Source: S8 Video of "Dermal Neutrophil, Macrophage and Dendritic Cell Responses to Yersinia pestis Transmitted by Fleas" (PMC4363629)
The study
The authors use confocal microscopy of the ear skin of living, anaesthetised mice to film immune cells in the dermis after flea bites or needle injection of the plague bacterium Y. pestis.

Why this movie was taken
It is a needle-injection comparison for the flea-bite movies. Abundant bright neutrophils could hide dimmer cells, so this LysM-eGFP mouse received anti-GR1 antibody 24 h and 4 h before infection, which depletes neutrophils and, to a lesser extent, inflammatory monocytes. About 1000 Y. pestis were then injected into the skin. Green is eGFP: dim cells are macrophages, bright cells are any remaining neutrophils. Red is dsRed in the bacteria; in related movies the paper notes that hair and hair follicles autofluoresce in the red channel. Single panel; confocal Z stacks every 2 min with a 20x objective, for about 4 h (printed clock 0 to 4 h 00 min 18 s). The delay between injection and first frame is not stated; no scale bar.

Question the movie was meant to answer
With most neutrophils removed, what do the dim green cells and the red bacteria do around the injection site over time?

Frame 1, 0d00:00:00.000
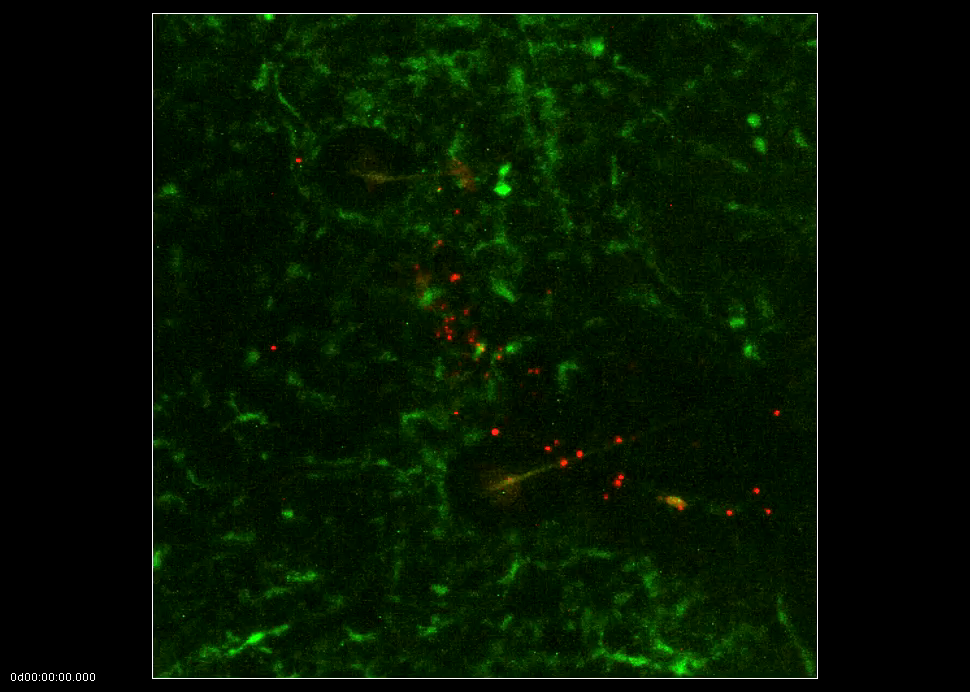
This is living ear dermis, where resident macrophages sample the matrix and engulf what they meet, while neutrophils normally pour out of the blood toward damage and bacteria within an hour or so. Both express eGFP from the LysM locus, macrophages dimly and neutrophils brightly. Anti-GR1 has removed most of the neutrophils, so the experiment asks whether the dim cells migrate to *Y. pestis*, take it up, or largely stay put. In other work, the bacterium resists phagocytes increasingly as it adapts to mammalian temperature, switching on its capsule and type III secretion [PMC3871965].

Only a few compact, bright cells are present, probably neutrophils that escaped the antibody. That fits depletion, but this frame alone cannot show it: in the study's uninfected flea-bite movie, undepleted skin also starts with few bright cells. Dim, irregular or elongated cells, consistent with macrophages, are spread through the dermis, with no dense ring around the bacteria. The dsRed bacteria form a loose cluster between two hair follicles, with more scattered beyond the lower follicle, probably marking where the inoculum was deposited. Most lie apart from eGFP cells, suggesting they are extracellular. A few overlap with eGFP signal, which could be early uptake or cells at different depths. The hairs and their follicles autofluoresce, so their diffuse signal is not bacterial.

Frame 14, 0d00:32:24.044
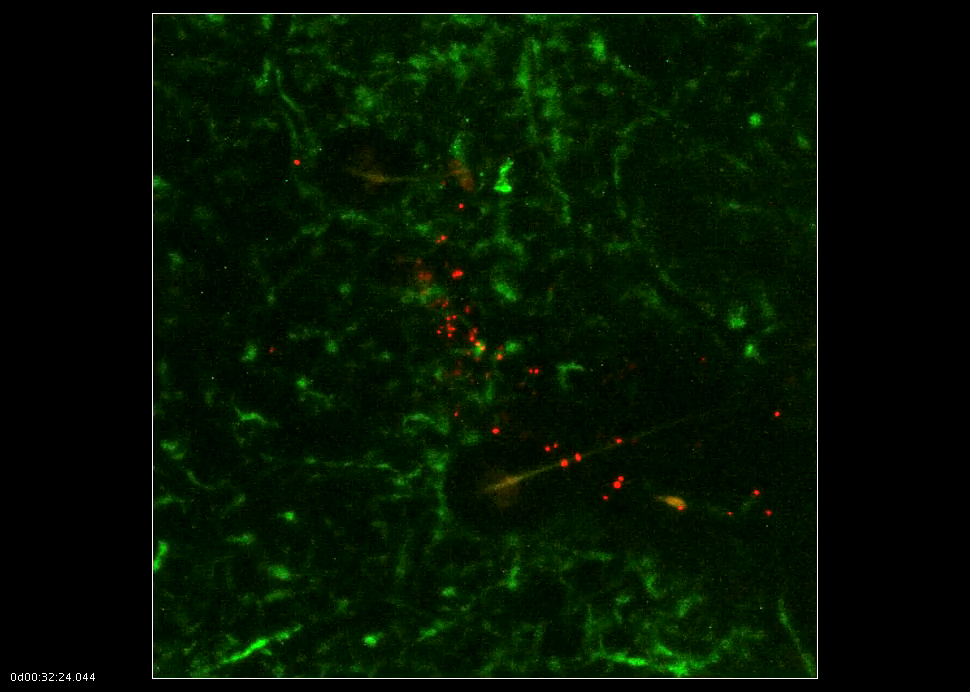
The resident macrophages mostly hold their positions over these 32 minutes, working locally rather than converging on the bacteria. Individual dim cells change outline: one elongated cell below the lower follicle draws into a more compact shape, while their neighbours keep the same places. In other work, dermal macrophages are largely sessile and probe by extending processes, which fits.

The few compact, bright cells are more mobile. One appears below the lower follicle within about five minutes and shifts toward an elongated cell, another is new farther out by the end, and one of a pair at the far side is no longer visible. These are probably residual neutrophils or monocytes patrolling, since none heads clearly for the bacteria and no swarm forms.

*Y. pestis*, known to be non-motile, keeps almost the same pattern, so phagocytes are not carrying bacteria away. Two single bacteria do dim. The isolated one far to the side of the cluster loses more than half its brightness, mostly between 24 and 27 minutes, but stays visible. One of three outlying bacteria beyond the lower follicle, lying against a dim eGFP cell, shrinks sharply in the last five minutes while its two neighbours stay bright. A drop in depth or degradation by the adjacent cell could explain the loss. No clear growth is visible.

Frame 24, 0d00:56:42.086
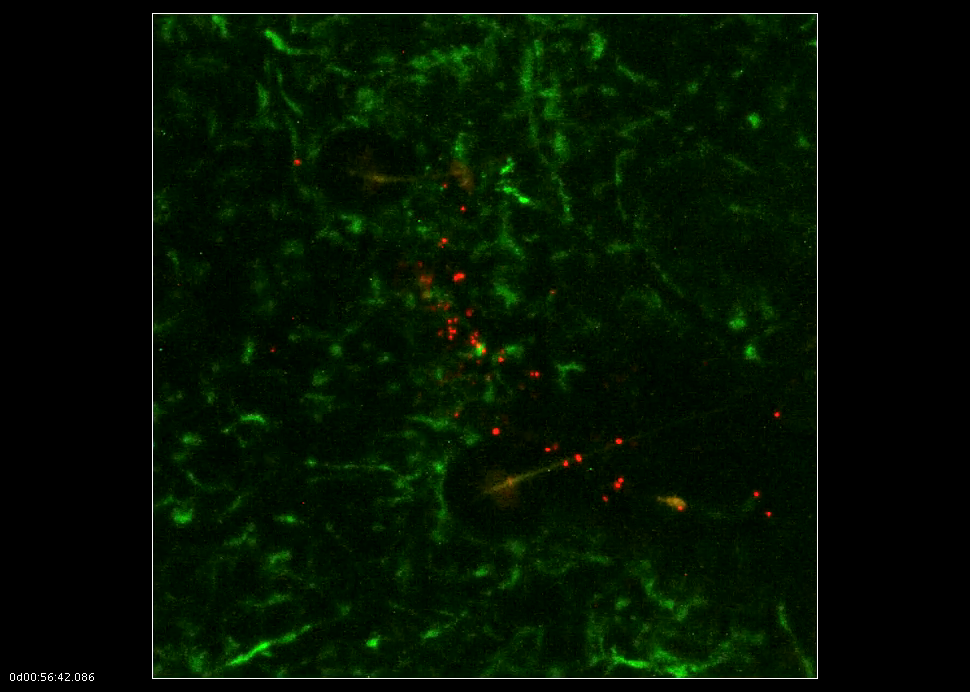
Most dermal macrophages still hold their ground, and the movement comes from a handful of brighter cells. One at the far edge of the field, level with the tissue below the lower follicle, crawls about two body lengths inward over 24 minutes, rounding and dimming as it goes. Another, beside the upper follicle, stays in place but changes from a compact body into separate bright streaks, as if extending processes, though two overlapping cells could look the same. Very bright cells are also caught only in passing: one at the upper margin around 38 minutes, and a row of three round bodies beyond the lower follicle around 40 minutes, almost entirely gone by the next frame. These are probably leukocytes carried along vessels, or one fast cell recorded at several depths.

No cells gather around *Y. pestis*, and the crawling cell remains far from the cluster, so its path is not clear evidence of chemotaxis. The outlying bacterium that was shrinking beside a dim eGFP cell is gone by 35 minutes and stays gone, while both neighbours keep their brightness. Uptake with degradation is possible, as is sinking out of the imaged depth. The other bacteria keep nearly the same layout. One group stays overlapped with an eGFP cell throughout, making attachment or uptake by a stationary phagocyte more plausible, but not proven.

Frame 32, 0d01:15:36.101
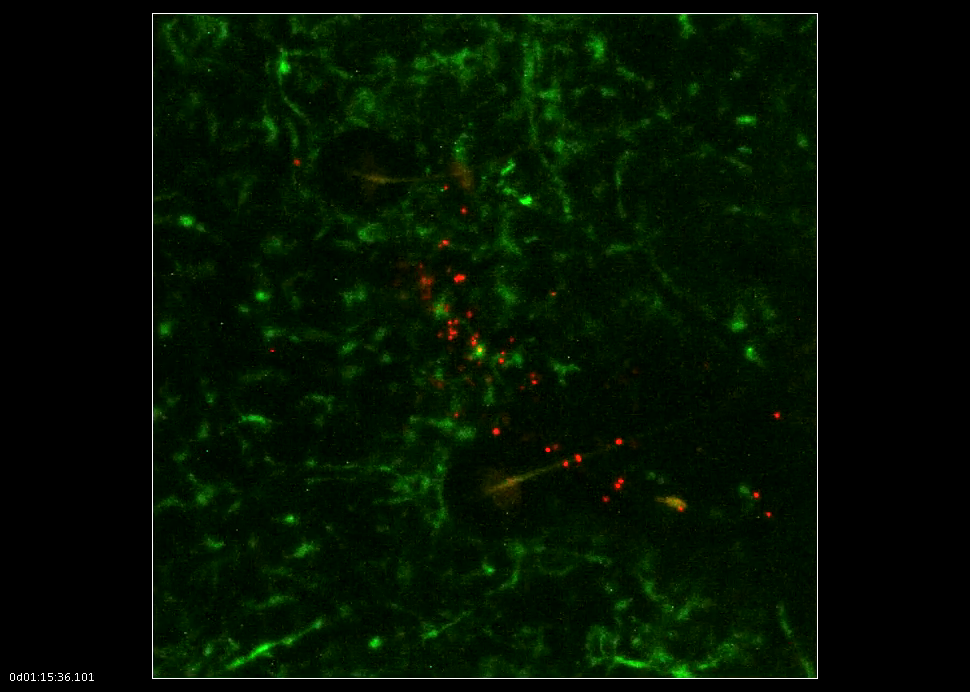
The resident macrophages still show no coordinated move toward *Y. pestis*. The clearest behaviour is local shape change in a few brighter cells. Near the upper margin, an elongated cell becomes a compact, bright body and shifts roughly one cell length toward the upper follicle, consistent with slow crawling. Beside that follicle, the lower of the two bright streaks rounds up while the upper one stays separate, so two neighbouring cells now look likelier than one cell extending processes.

After about 67 minutes, several small, brighter cells appear together in the dermis to the side of the bacterial cluster, and an eGFP patch strengthens within its upper part. Recruited phagocytes could explain this, but fainter cells and fibre-like outlines nearby change at the same time, so a slight depth shift is at least as likely.

The bacteria largely keep their layout, although one pair changes orientation. The eGFP-associated group also stays put, so neither dispersal nor clearance is evident.

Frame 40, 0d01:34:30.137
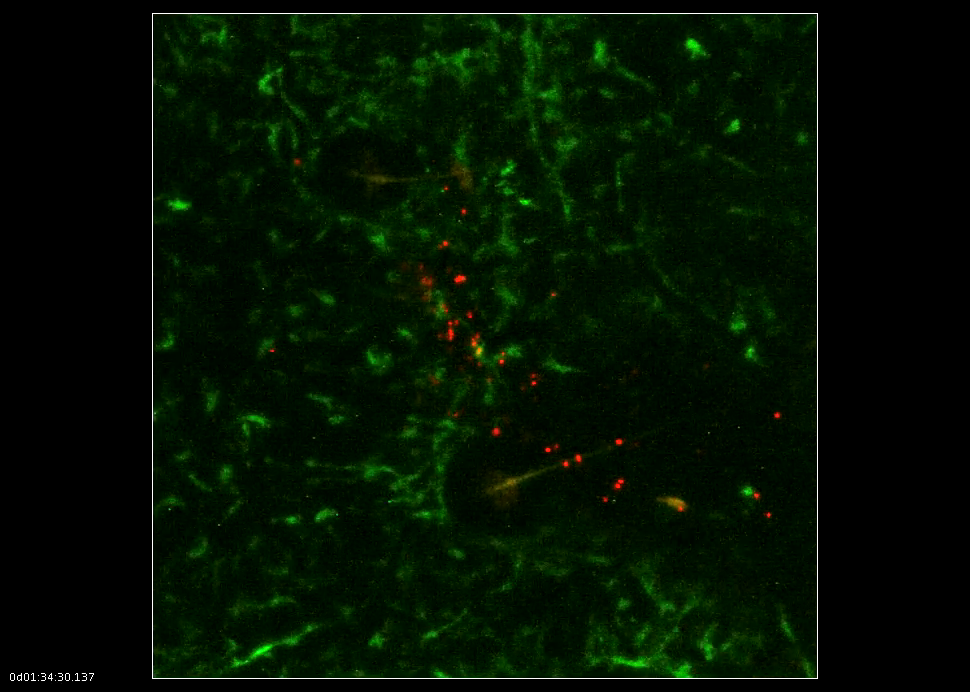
Some dermal phagocytes now make close contact with outlying *Y. pestis*, though there is still no general move toward the main cluster. A dim cell beside the isolated bacterium, far to the side of the cluster, advances less than a cell length and meets it by about 85 minutes. The bacterium stays put and visible, so this is probably probing or early attachment, with no clear engulfment. Beyond the lower follicle, another eGFP cell becomes compact and brighter next to an outlying bacterium, again without displacing it.

Cells beside the main cluster are also active: small bodies draw together and become a curved, ring-like profile that encloses no visible bacteria. Such individual reshaping supports some real motility among the cells noted earlier, rather than a depth shift alone. By contrast, a bright cell at the far side crawls about one body length away from the cluster and elongates, and the compact cell near the upper margin reopens into a looped shape. The bacterial layout hardly changes, so contact has not yet become visible clearance.

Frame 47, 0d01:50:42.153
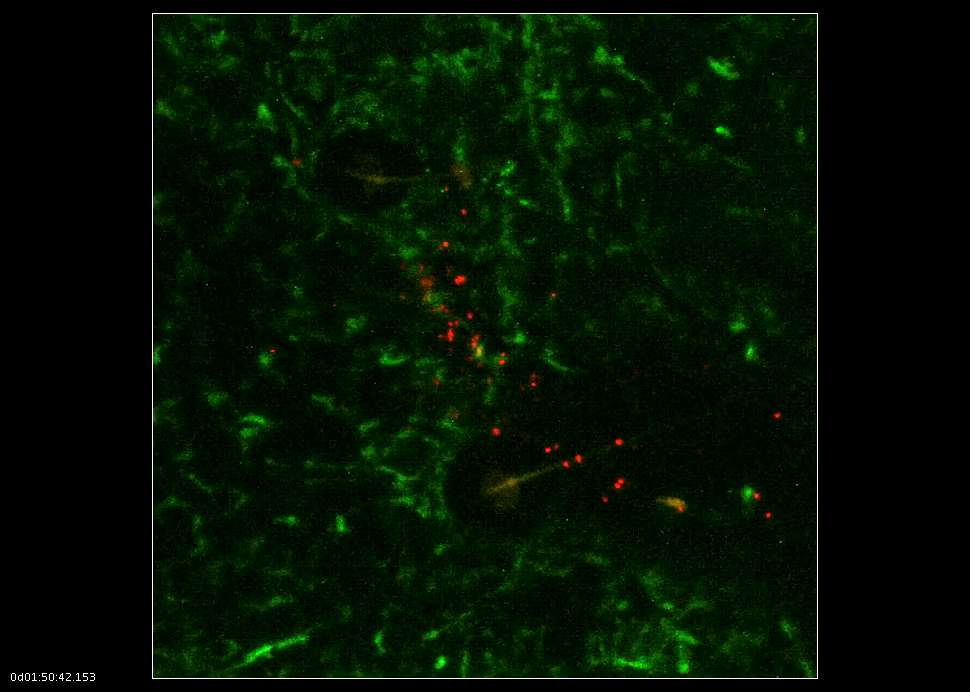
Some dermal phagocytes near the main *Y. pestis* cluster now move toward it, the first hint of a directional response. The ring-like cell flattens and shifts about half a body length closer. A dim, rounded cell above it does more: it passes another dim cell crawling the opposite way near 100 minutes, then keeps a steady, nearly straight course, covering about three body lengths in all. Neither clearly reaches the bacteria. Probably these cells sense damage signals or bacterial products, but two tracks cannot separate that from random crawling.

Brighter cells follow no common direction. The one near the upper margin closes its loop into a compact body and slides toward the upper follicle; one on the opposite side crawls sideways, coming no nearer the cluster; and a third, at the far edge, slips out of view. Below the isolated bacterium, a dim cell crawls two to three body lengths up to a stationary elongated one.

The cell touching the isolated bacterium stretches and dims, then compacts again beside it. A dim process also bends onto a second outlying bacterium beside the upper follicle, and the contact beyond the lower follicle persists. None of these bacteria is displaced and the wider pattern is unchanged, so contact still has not become clear uptake or removal.

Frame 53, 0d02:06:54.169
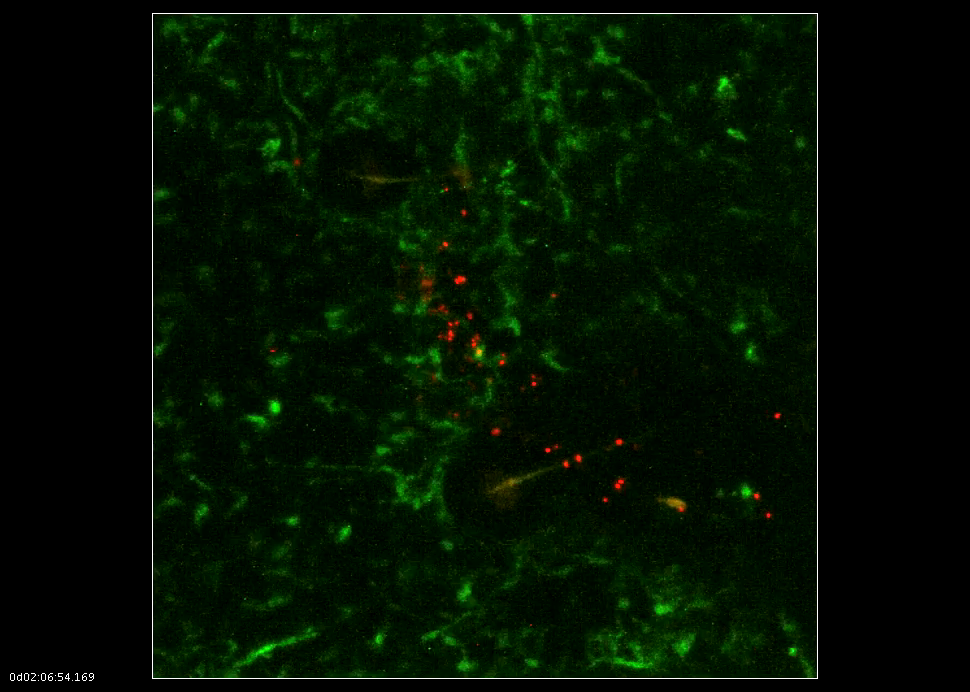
The first eGFP-positive cell drawn toward the main *Y. pestis* cluster now reaches its edge, and a second takes up the same route. The dim, rounded cell keeps its steady course for two more body lengths, fading as it goes, and by about 127 minutes lies at the cluster's margin. From about 116 minutes another dim cell becomes clear behind it and follows almost the same line for one to two body lengths. A shared cue would explain this, and so would a common track through the matrix. The flattened cell below them separates into two bodies, which end up beside the cluster's edge and a faint bacterium. One cell extending a process and two neighbouring cells are both possible.

The bright cell near the upper margin slides one to two body lengths toward the upper follicle, reopening its loop. The dim cell that had crawled up to the elongated one merges with its outline near 113 minutes, and a compact, very bright cell comes out on the other side over the next ten. Probably this is one cell, a residual neutrophil or monocyte, crossing its neighbour and rising into focus.

The cell at the isolated bacterium shifts underneath it without moving it, which fits probing better than uptake. The bacterial pattern remains essentially unchanged, with no visible clearance or growth.

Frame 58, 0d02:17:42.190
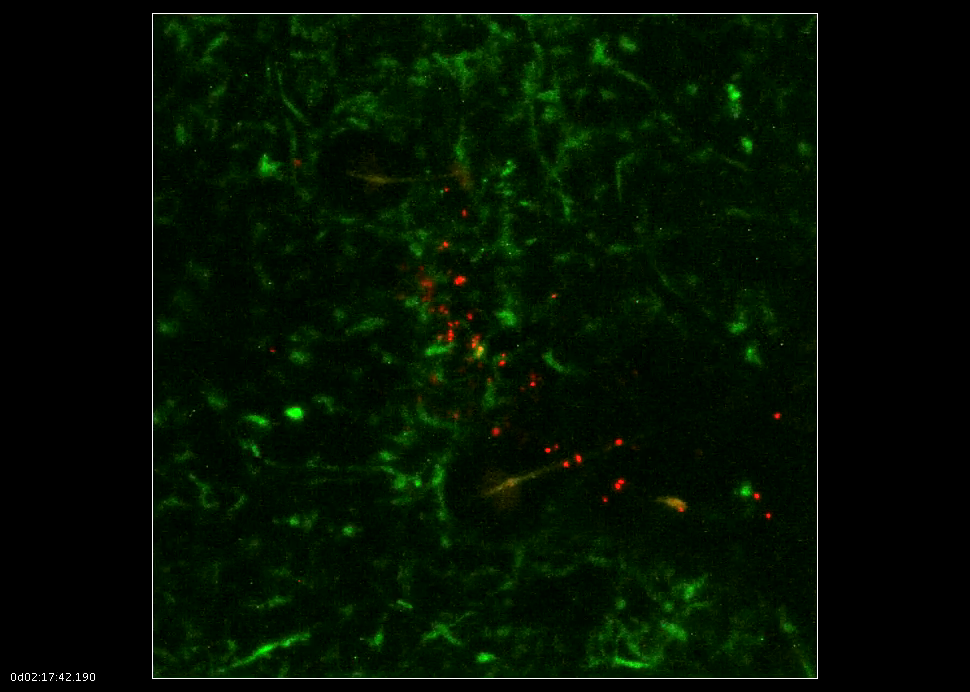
Several phagocytes to one side of the main *Y. pestis* cluster now crawl in its general direction, which strengthens the case for attraction. The second dim cell follows its predecessor's route for about two body lengths, stretching along its path. The compact, bright cell, probably a residual neutrophil or monocyte, holds still at first, then swells in outline and moves about one body length off its elongated neighbour. That neighbour and the bacteria stay put, so this is crawling, not tissue drift. Both cells remain short of the cluster, and a few short tracks cannot prove chemotaxis.

The third is the cell at the isolated bacterium, which moves off toward the cluster and leaves it behind, dim but in place. That contact was therefore probing, or failed uptake.

At the cluster's edge, the two bodies become one streak beside the bacteria, which favours a single reshaping cell. The bacterial layout is unchanged, so clearance remains undetectable.

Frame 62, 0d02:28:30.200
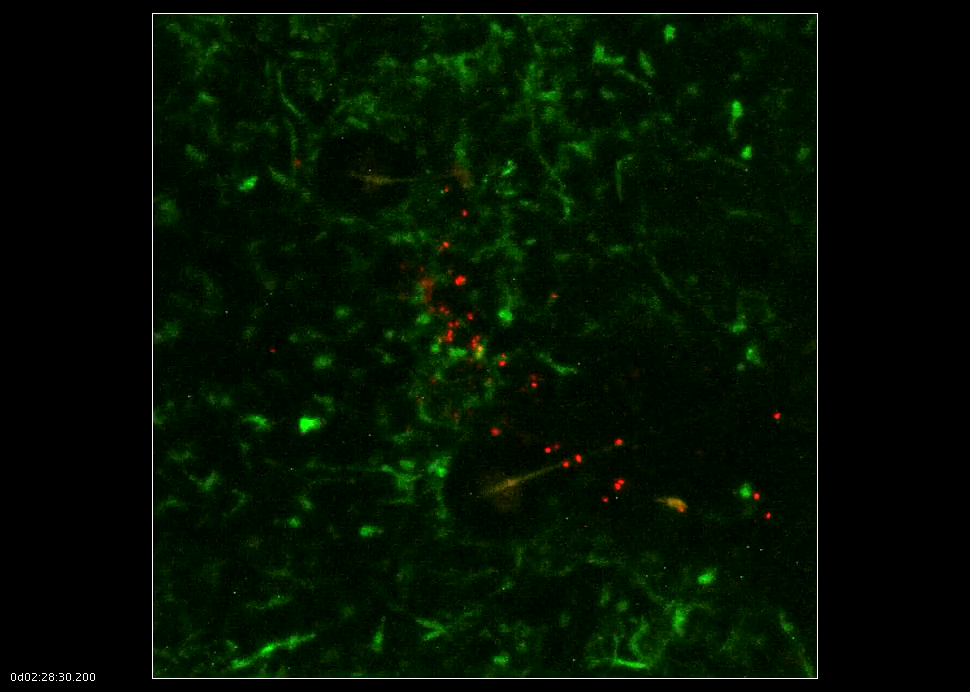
Phagocytes to one side of the main *Y. pestis* cluster keep crawling, mostly inward but with little speed. The dim cell that left the isolated bacterium speeds up after about 143 minutes and moves roughly one more body length toward the cluster, leaving the bacterium in place. The second dim cell shortens and fades but can be followed for another one to two body lengths, close to the cluster's edge, where its signal becomes hard to tell from its neighbours'. The compact, very bright cell creeps, then pushes out lobes and turns toward the lower follicle, probably exploring by amoeboid crawling. Beside the upper follicle, a bright body separates from a dimmer streak and moves away.

At the cluster's edge, the streak separates into two bodies again, one closer to the bacteria already overlapping eGFP. My earlier preference for a single reshaping cell was therefore too firm. Hazy eGFP signal also strengthens among the lower bacteria, through cell entry or a small depth change. The bacterial layout holds, so closer contact still brings no visible clearance.

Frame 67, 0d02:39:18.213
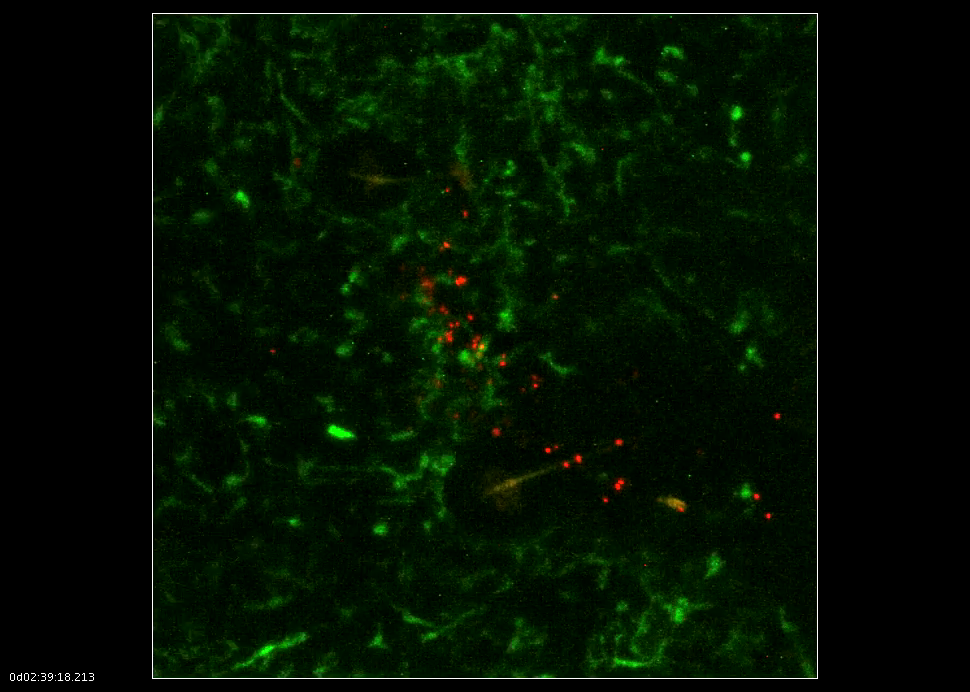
The phagocytes on one side of *Y. pestis* now give their best support yet for attraction, though few are involved. The dim cell that left the isolated bacterium keeps advancing toward the main cluster at roughly one body length over 11 minutes, stretching along its path and then compacting. A small eGFP-positive cell appears near it at about 157 minutes, and by the end two small bodies lie closer to the bacteria. This could be fast crawling or different cells entering focus.

The very bright cell, probably a residual neutrophil or monocyte, crawls steadily and elongates. It aims nearer the lower follicle than the bacteria, yet its course still brings it one to two body lengths closer to them. The bright cell that left the upper follicle creeps on without coming nearer, so any cue is not followed equally by all.

At the cluster's edge, one eGFP body draws in from a streak, brightens and comes to abut the bacteria that already overlap eGFP. It is probably probing or attaching; those bacteria stay visible and in place, so uptake is unproven. The wider bacterial layout still shows no clearance.

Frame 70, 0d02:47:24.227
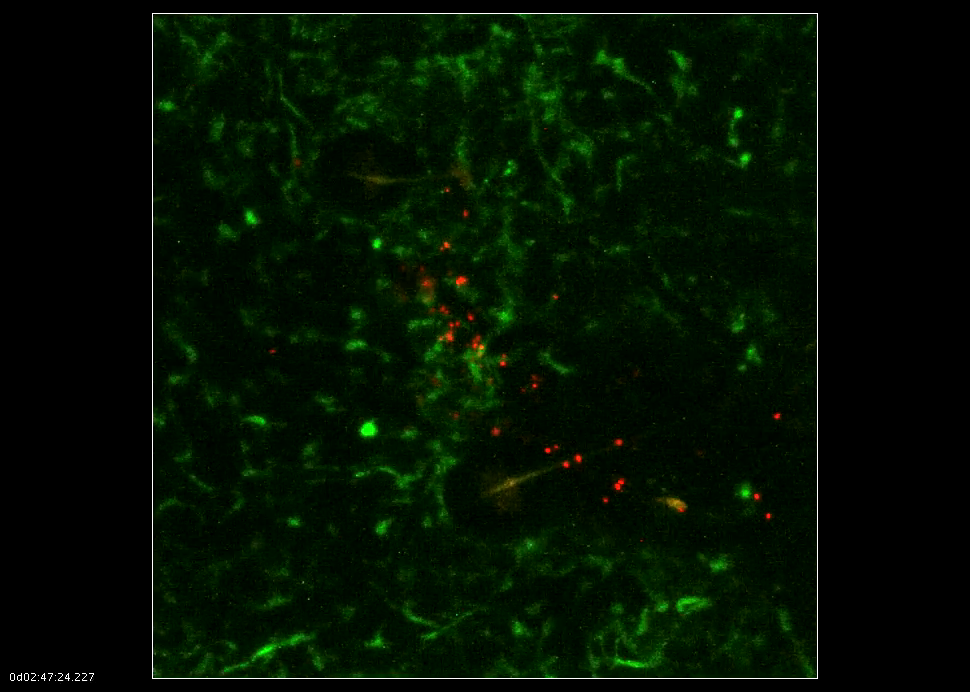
The phagocytes around *Y. pestis* crawl inward together in this interval, with one clear exception. Of the two small bodies that had drawn near the cluster, one appears to run along its flank toward the upper follicle, fastest in the last three minutes, and ends as a compact, brighter cell that has not entered the bacteria.

The very bright cell, probably a residual neutrophil or monocyte, advances about one body length. It slows and rounds up on the way, perhaps pausing to reorient, and its path now bends away from the lower follicle, more toward the bacteria. Near the upper follicle, a bright cell and a dimmer neighbour crawl the same way, off the follicle and now closer to the cluster. Cells starting at different places therefore share a destination better than they share a compass direction, which favours a cue from the injection site over a common tissue track. One bypassing cell weakens that case without overturning it.

At the cluster's edge, the compact body abutting the bacteria spreads into a dimmer streak. The bacteria stay visible and in place, fitting continued probing without clearance.

